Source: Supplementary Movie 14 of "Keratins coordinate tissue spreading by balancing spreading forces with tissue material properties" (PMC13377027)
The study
The authors film living zebrafish embryos during epiboly, when the enveloping cell layer (EVL), a thin surface epithelium, spreads over the large yolk cell. They alter keratin levels and pulling forces and examine what keratin filaments do in this tissue.

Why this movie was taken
It belongs to a set of movies following different cell-cell junction proteins in embryos with and without normal keratin. Green is taken to report Jup-a (plakoglobin a), which the paper uses as a marker of desmosomal junctions; the marker is named in the caption, not in the frames, and the exact reporter line is not given in the text available. Left panel: embryo injected with control morpholino ("Control MO"). Right panel: embryo injected with keratin morpholino ("Keratin MO"), in this paper normally against keratin 4 plus keratin 8. The printed clock runs from 04:00:00 to 10:41:05, probably hours post fertilisation, over 47 frames (about 8.7 min apart if evenly spaced). A scale bar is drawn, but its length is not stated in the text available.

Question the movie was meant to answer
How do the amount and location of Jup-a in the EVL compare over time between control and keratin-morpholino embryos?

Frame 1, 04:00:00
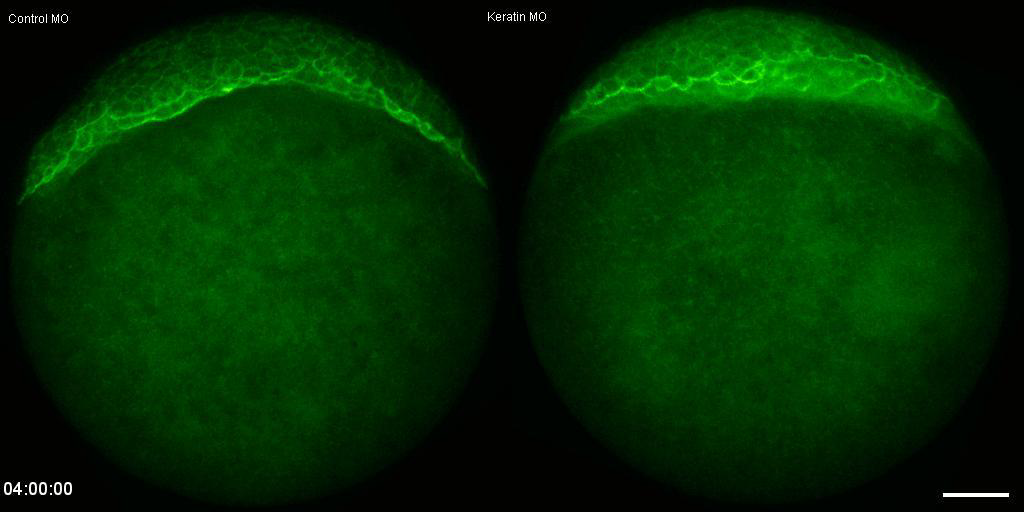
The enveloping layer (EVL) is a one-cell-thick epithelium covering the blastoderm, sealed at its margin to the yolk syncytial layer (YSL), the nucleated surface cytoplasm of the yolk cell. In epiboly, as known from other work, actomyosin in the YSL pulls this margin toward the vegetal pole while EVL cells flatten and stretch, so their junctions must carry tension. Plakoglobin (Jup-a) links desmosomal cadherins, through desmoplakin, to keratin filaments, although it can also join adherens junctions. Depleting keratin therefore asks whether the filaments help recruit or retain Jup-a at junctions as load builds.

Both embryos are at an early stage, with the EVL still capping the animal region and most of the yolk uncovered. Jup-a already outlines EVL cells in both, so some junctional recruitment has occurred despite the keratin morpholino. In the control it is strongest along a nearly continuous margin, where the EVL meets the yolk cell. In the morphant the marginal outline is scalloped, and a diffuse band lies vegetal to it, probably reporter in YSL cytoplasm rather than at junctions. The yolk close-up shows haze without cell outlines, probably autofluorescence or unlocalised reporter. Differences in tilt and reporter dose could also contribute, so one frame cannot establish a keratin effect.

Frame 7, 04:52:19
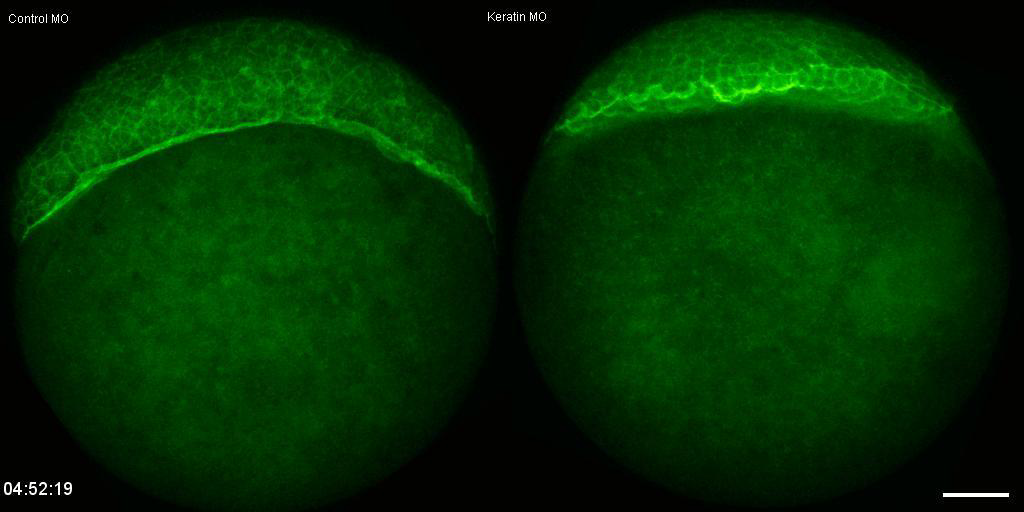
The EVL has begun to advance over the yolk in both embryos, further in the control, where the margin moves steadily vegetalward. The control edge also tightens: scalloped marginal outlines and a paler strip along part of the edge give way to a thin, smooth Jup-a line over much of the margin. This fits rising circumferential tension as YSL actomyosin engages the EVL, though tension is not measured here.

In the keratin morphant, the margin advances less and stays scalloped, while the diffuse band vegetal to it narrows. This supports the YSL reading, since the external YSL is known to narrow at this stage, and suggests that the morphant is passing later through a step the control has nearly finished. Delay from keratin loss or a staging difference could explain this.

Jup-a at the morphant margin is not lost; it brightens locally, so normal keratin levels are probably not required for its early recruitment. Incomplete knockdown remains possible.

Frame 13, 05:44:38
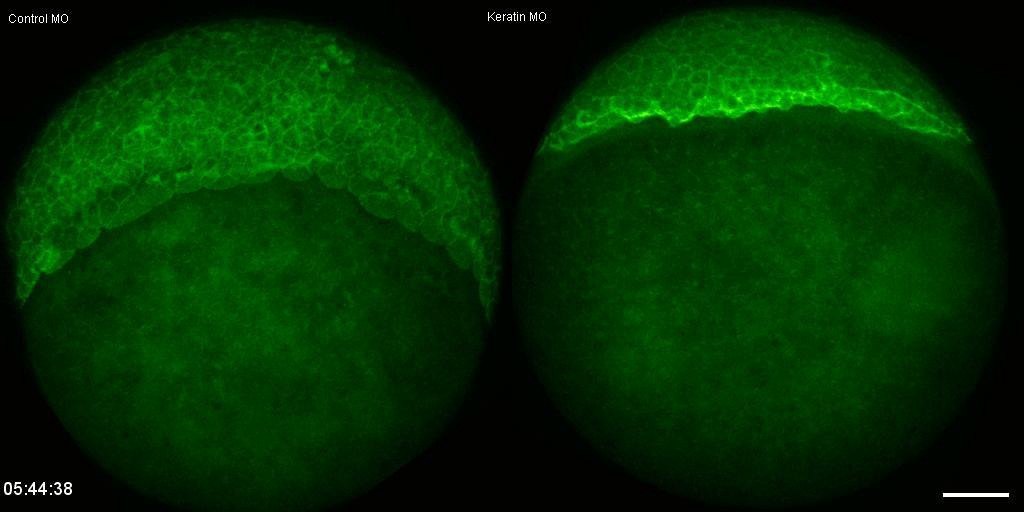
In the control, the outermost EVL cells spread vegetalward over the yolk. The tight marginal Jup-a line breaks up from about 05:10, and broad, convex cells emerge beyond it, with dimmer outlines. The line persists briefly behind this front row, then mostly fades. Probably these cells had been narrow or folded at the edge, stacking their junctions into one bright line, and now flatten, spreading Jup-a over more membrane. I would therefore withdraw the reading of the earlier smooth line as rising circumferential tension: a ring under increasing tension should stay taut, yet this edge becomes scalloped. Deep cells lagging under the EVL could also make the front row look paler. At one flank the line does not disperse completely: from about 05:18 a compact, Jup-a-rich group of small cells stays behind within the front.

The morphant margin advances much less. Its diffuse YSL band nearly disappears, except toward the flanks, as Jup-a gathers into a bright, jagged marginal line that is strongest at about 05:27 and resembles the control's earlier state. Higher marginal Jup-a may thus reflect delay rather than greater recruitment; comparison at matched epiboly would separate these.

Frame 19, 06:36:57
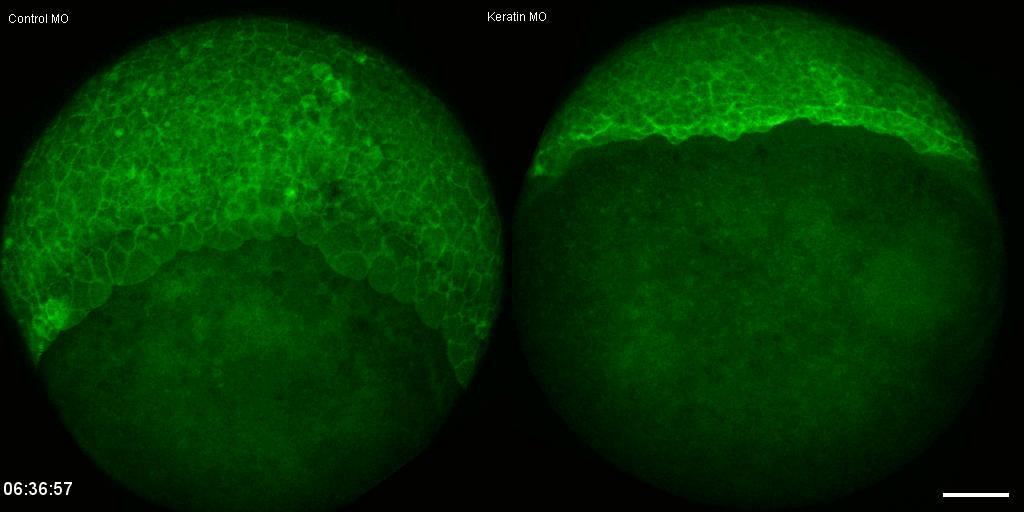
In the control, epiboly continues steadily and the EVL appears to outrun the tissue beneath it. The leading cells spread into a broader pale zone where large Jup-a outlines stand alone, while a denser, finer mesh stays behind. This supports the lagging-deep-cell reading: the mesh probably includes deep cells, so part of the front's dimness need not be Jup-a loss. Junctions between leading cells remain distinct as these cells enlarge, so contacts persist during spreading. The compact cluster at the flank brightens and travels with the margin. It may be dorsal forerunner cells, which in other work come from dorsal EVL cells that constrict apically and are dragged vegetally by lasting apical contacts with the EVL and YSL (PMC8460252); its identity here is untested. A loose chain of bright, rounded cells also becomes clear on the animal side, well behind the margin, and its nature is unknown.

The morphant margin advances only about a quarter as far. Its bright marginal Jup-a line dims, and a narrow paler rim emerges beyond it, clearest at one flank from about 06:28. This resembles the control's transition over an hour earlier, favouring delayed, slower spreading over lasting marginal Jup-a enrichment. Bleaching could contribute to the dimming, but would not produce the new rim.

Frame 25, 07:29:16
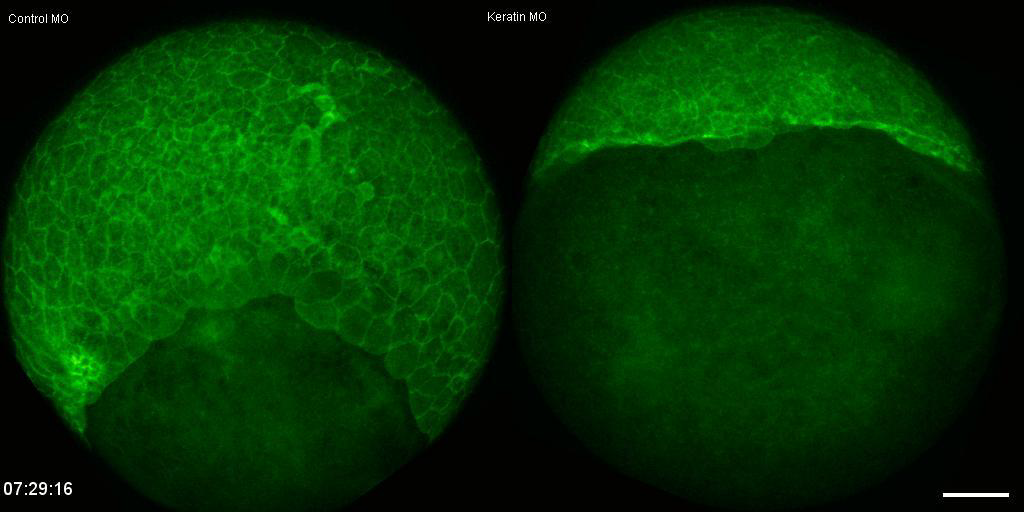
In the control, the EVL carries its margin past the yolk's widest region and starts closing around the vegetal pole. The exposed yolk narrows from both flanks, and the margin loses some scallops, straightening in places. A shrinking margin pulled by YSL actomyosin, known from other work, would probably do this. Jup-a outlines persist on large, stretched EVL cells and become clearer over the flanks, so junctions are maintained during spreading. The flank cluster keeps pace with the margin, its small cells brightening in a rosette-like group, still compatible with forerunner cells.

The morphant EVL keeps advancing at its earlier slow rate until about 07:20. Its broad marginal band of Jup-a outlines narrows into a thinner, smoother line from about 07:11, a step the control passed around 05:00, and a small pale bulge lies beyond it by 07:29. Marginal Jup-a does not accumulate again: its brightness keeps falling slowly, so the thin line more likely reflects cells flattening or folding at the edge than new recruitment. The apparent retreat of the margin at 07:29 should not be read as recoil or arrest, because tissue shifts sideways and the yolk pattern also changes in that one step, as if the embryo rolled. The delay reading therefore still stands, with spreading that is also slow.

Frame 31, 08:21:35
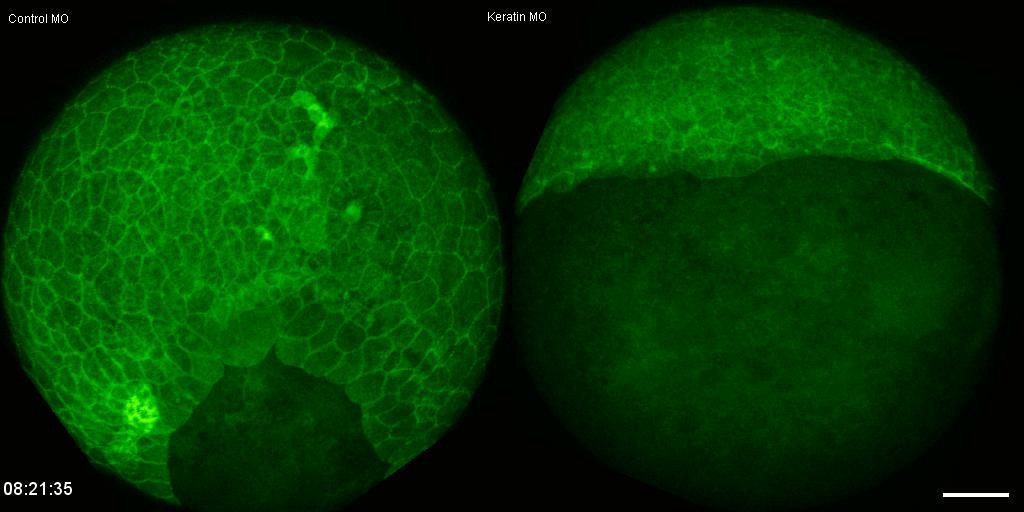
The control EVL keeps closing around the vegetal pole, and its margin narrows markedly from both flanks. Jup-a outlines on the flanks and animal side grow crisper as the fine mesh beneath them fades, probably because deep cells thin out or move from view, so clearer junctions need not mean more recruitment. Two broad leading cells meet at a sharp cusp in the margin, suggesting that neighbouring cells advance unevenly where the YSL pulls on them. The flank cluster compacts into a brighter net of small cells with flattened EVL cells between it and the margin, again compatible with forerunner cells.

In the morphant, spreading speeds up to clearly more than its earlier rate, though the margin still covers less ground than the control's. As it advances, its bright Jup-a line loosens from about 07:46 and persists mainly at one flank, while the pale bulge widens and cell outlines reappear behind it. Marginal signal falls by about a fifth, so dispersal of the line goes with faster advance, as it did in the control. This fits marginal cells unfolding and flattening, and it supports delay; reporter loss could contribute to the dimming.

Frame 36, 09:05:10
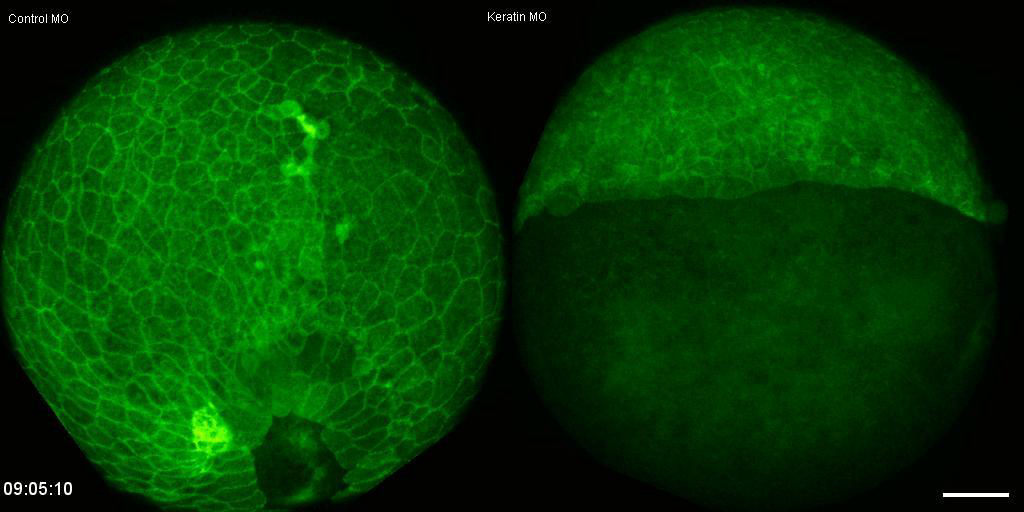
The control EVL is approaching closure: its margin contracts steadily to a small opening around the vegetal pole, and nearby cells narrow along the margin and lengthen toward it. Large cells cannot fit unchanged around a shrinking edge, so marginal narrowing probably accommodates the YSL's pull; in other studies, EVL cells elongate appreciably only late and near the leading edge, and cell rearrangement also shortens the margin (PMC13139408), which I cannot confirm here. The cusp flattens, so uneven advance there was transient. Jup-a still outlines the elongated cells, and the bright cluster follows the margin toward the pole. A diffuse glow in the uncovered yolk may be YSL cytoplasm gathering as its surface shrinks, or out-of-focus signal.

The morphant EVL is now in its fastest phase of spreading, with its whole margin advancing. Its remaining bright flank line fades while a pale row with faint Jup-a outlines appears along the edge, including one large, rounded, outlined marginal cell at one flank that resembles the control's early leading cells. This supports marginal cells unfolding and flattening. At the opposite flank a dim round body bulges beyond the embryo's outline at 08:56–09:05, perhaps a bleb or a loosening cell, which could mark local fragility. The morphant can therefore spread faster once its margin has flattened, so a late start and a slow early phase both contribute to its lag.

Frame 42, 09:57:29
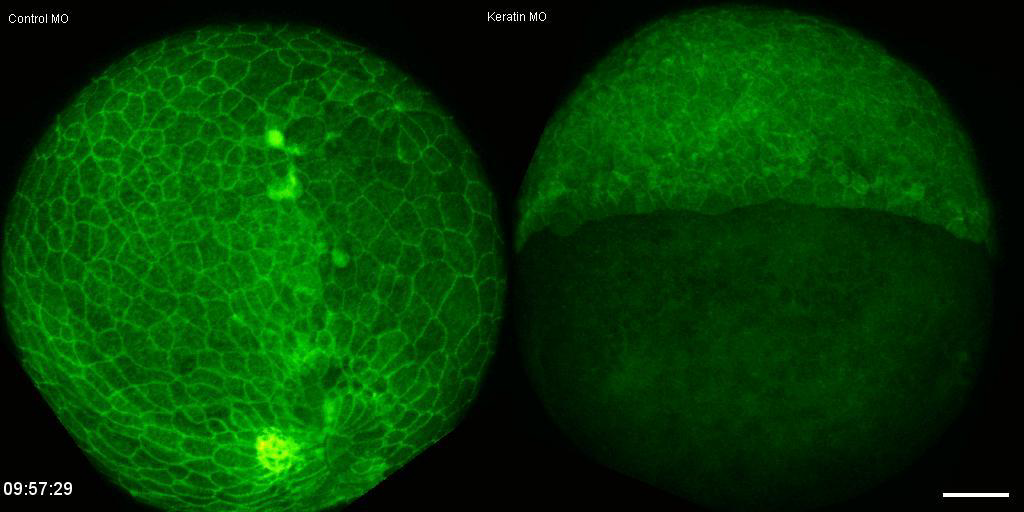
The control EVL completes epiboly: its opening shrinks quickly to a curved slit by about 09:31, then seals more slowly, with no uncovered yolk discernible by 09:57. The opposing margins meet along a line, and surrounding cells taper toward it like petals. YSL contraction probably draws these margins together, but forming new junctions across the seam may be a separate step; no bright Jup-a seam appears yet, although a wedge of tapered cells at one end of the slit brightens. The darker patch behind the margin shrinks as the finer mesh encroaches, suggesting that deep cells are catching up beneath the EVL. The bright cluster stays compact and reaches the closure site, strengthening the forerunner-cell reading, since these cells are known to gather there before forming Kupffer's vesicle.

The morphant EVL still advances, but more slowly than in the previous hour, and its marginal row widens into a paler band with faint Jup-a outlines, resembling the control hours earlier. The body that bulged from one flank is gone by 09:14, while the large marginal cell at the other flank stays in the sheet. The margin remains continuous, weakening my suggestion of local fragility. Behind the pale row, bright rounded patches begin to appear from about 09:22–09:40, probably deep cells rounding up or crowding beneath the EVL.

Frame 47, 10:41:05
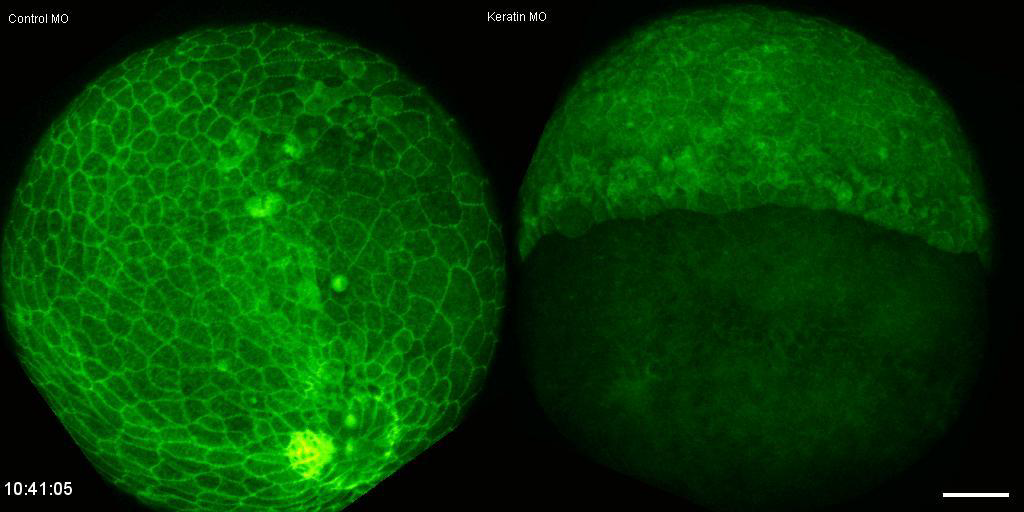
The control EVL, now closed, settles rather than spreads. Cells around the closure point still taper like petals, so shape and junctions have not yet relaxed. No continuous Jup-a seam forms; instead signal gathers into two compact spots in line with the former slit, where tapered cells converge, probably crowded junctions or cell tips drawn together by closure. A bright, beaded arc also builds up along the far side of the petal cells from the cluster, probably crumpled junctions or deep cells beneath. The cluster shifts toward the closure point while staying compact, as forerunner cells would. The fine mesh keeps its sharp edge beside the clearer patch, so my note that deep cells were catching up holds less well here.

The morphant margin stops advancing after about 10:15, still short of the yolk's equator. A pair of bright, rounded cells reaches the edge at 10:06–10:15, then one fades from view without leaving a gap. The rounded clumps behind the pale marginal row brighten and multiply, probably deep cells rounding up or losing cohesion, possibly from declining health, while the EVL edge stays continuous. Jup-a still faintly outlines marginal and animal-side EVL cells, so junctional recruitment survives the morpholino but appears weaker than in the control. Because spreading differs so much, and only one embryo per condition is shown, keratin's direct effect remains unresolved.

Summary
The EVL spreads over the yolk as a continuous sheet. From other work, YSL actomyosin pulls its margin vegetalward, and cell junctions must hold while the cells flatten.

At 04:00 Jup-a outlines EVL cells in both embryos and is brightest near the margin. In the control, that marginal line disperses from about 05:10, and broad leading cells spread beyond it by 05:44. The margin passes the yolk's widest region by 07:29, shrinks to a small opening by 09:05 and closes by 09:57. Jup-a outlines persist on the enlarged cells and on the cells that taper toward the closure point.

In the keratin morphant, the margin advances slowly until about 07:20. Marginal Jup-a peaks once, at about 05:27, then declines as the line smooths (07:11) and disperses from 07:46. A pale marginal row emerges, and spreading is fastest between 07:29 and 09:05, then slows and stops after about 10:15, short of the equator, with bright clumps behind the margin but no visible tear. A brief apparent retreat at 07:29 fits the embryo rolling. A late start, slow spreading and a final arrest all contribute.

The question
The movie answers partly. Early on, the morphant recruits Jup-a to junctions, and its marginal signal exceeds the control's at 05:44, probably because cells crowd or fold there. In the companion E-cadherin movie, the margin is also bright and scalloped, then smooth, and later in the morphant, so this marginal line is not specific to Jup-a.

Later the difference reverses. Signal in the control's spreading tissue rises by about a fifth and its outlines sharpen, while mean signal over the morphant's blastoderm falls by about 30%. Morphant yolk haze also falls, so bleaching or changed background may explain part of this loss. With about 60% of the visible disc uncovered in both, the morphant at 10:41 has fainter outlines than the control at 05:44, so stage alone may not explain the difference. This suggests that keratin supports Jup-a maintenance more than initial recruitment. Jup-a need not mean desmosomes throughout: electron microscopy found no mature EVL desmosomes early in epiboly but complete ones by shield stage (PMC3268089). Reporter dose, deep-cell signal, health and having one embryo per condition prevent a firm conclusion.

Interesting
1. In both embryos a bright marginal Jup-a line precedes faster spreading and disperses as pale leading cells appear, about two and a half hours later in the morphant. Marginal cells may be folded or narrow until they flatten. Moderate confidence. Cross-sectional imaging with a membrane marker, measuring Jup-a per unit of junction length, would separate folding from recruitment.

2. A compact Jup-a-rich cluster appears at the control margin at about 05:18, follows it to the closure site and is brightest at 10:41. If these are dorsal forerunner cells, which are dragged by apical contacts with the EVL and YSL (PMC8460252), strong adhesion might maintain those contacts and keep the group together. Identity is fairly likely, the function speculative. A sox17 reporter would test identity; Jup-a depletion in these cells would test function.

3. Bright, rounded clumps form behind the morphant margin from about 09:22–09:40 and intensify as it stops, while the EVL edge stays continuous. Deep cells may be losing cohesion, blocked from advancing or dying. In the companion E-cadherin movie, the morphant's margin becomes clumpy at about 11:20–11:35 and the embryo breaks down within an hour, so the clumps here could be an early sign of failure. Low confidence. Deep-cell labelling and a death marker would distinguish these; restoring keratin only in the EVL would test whether the cause lies there.

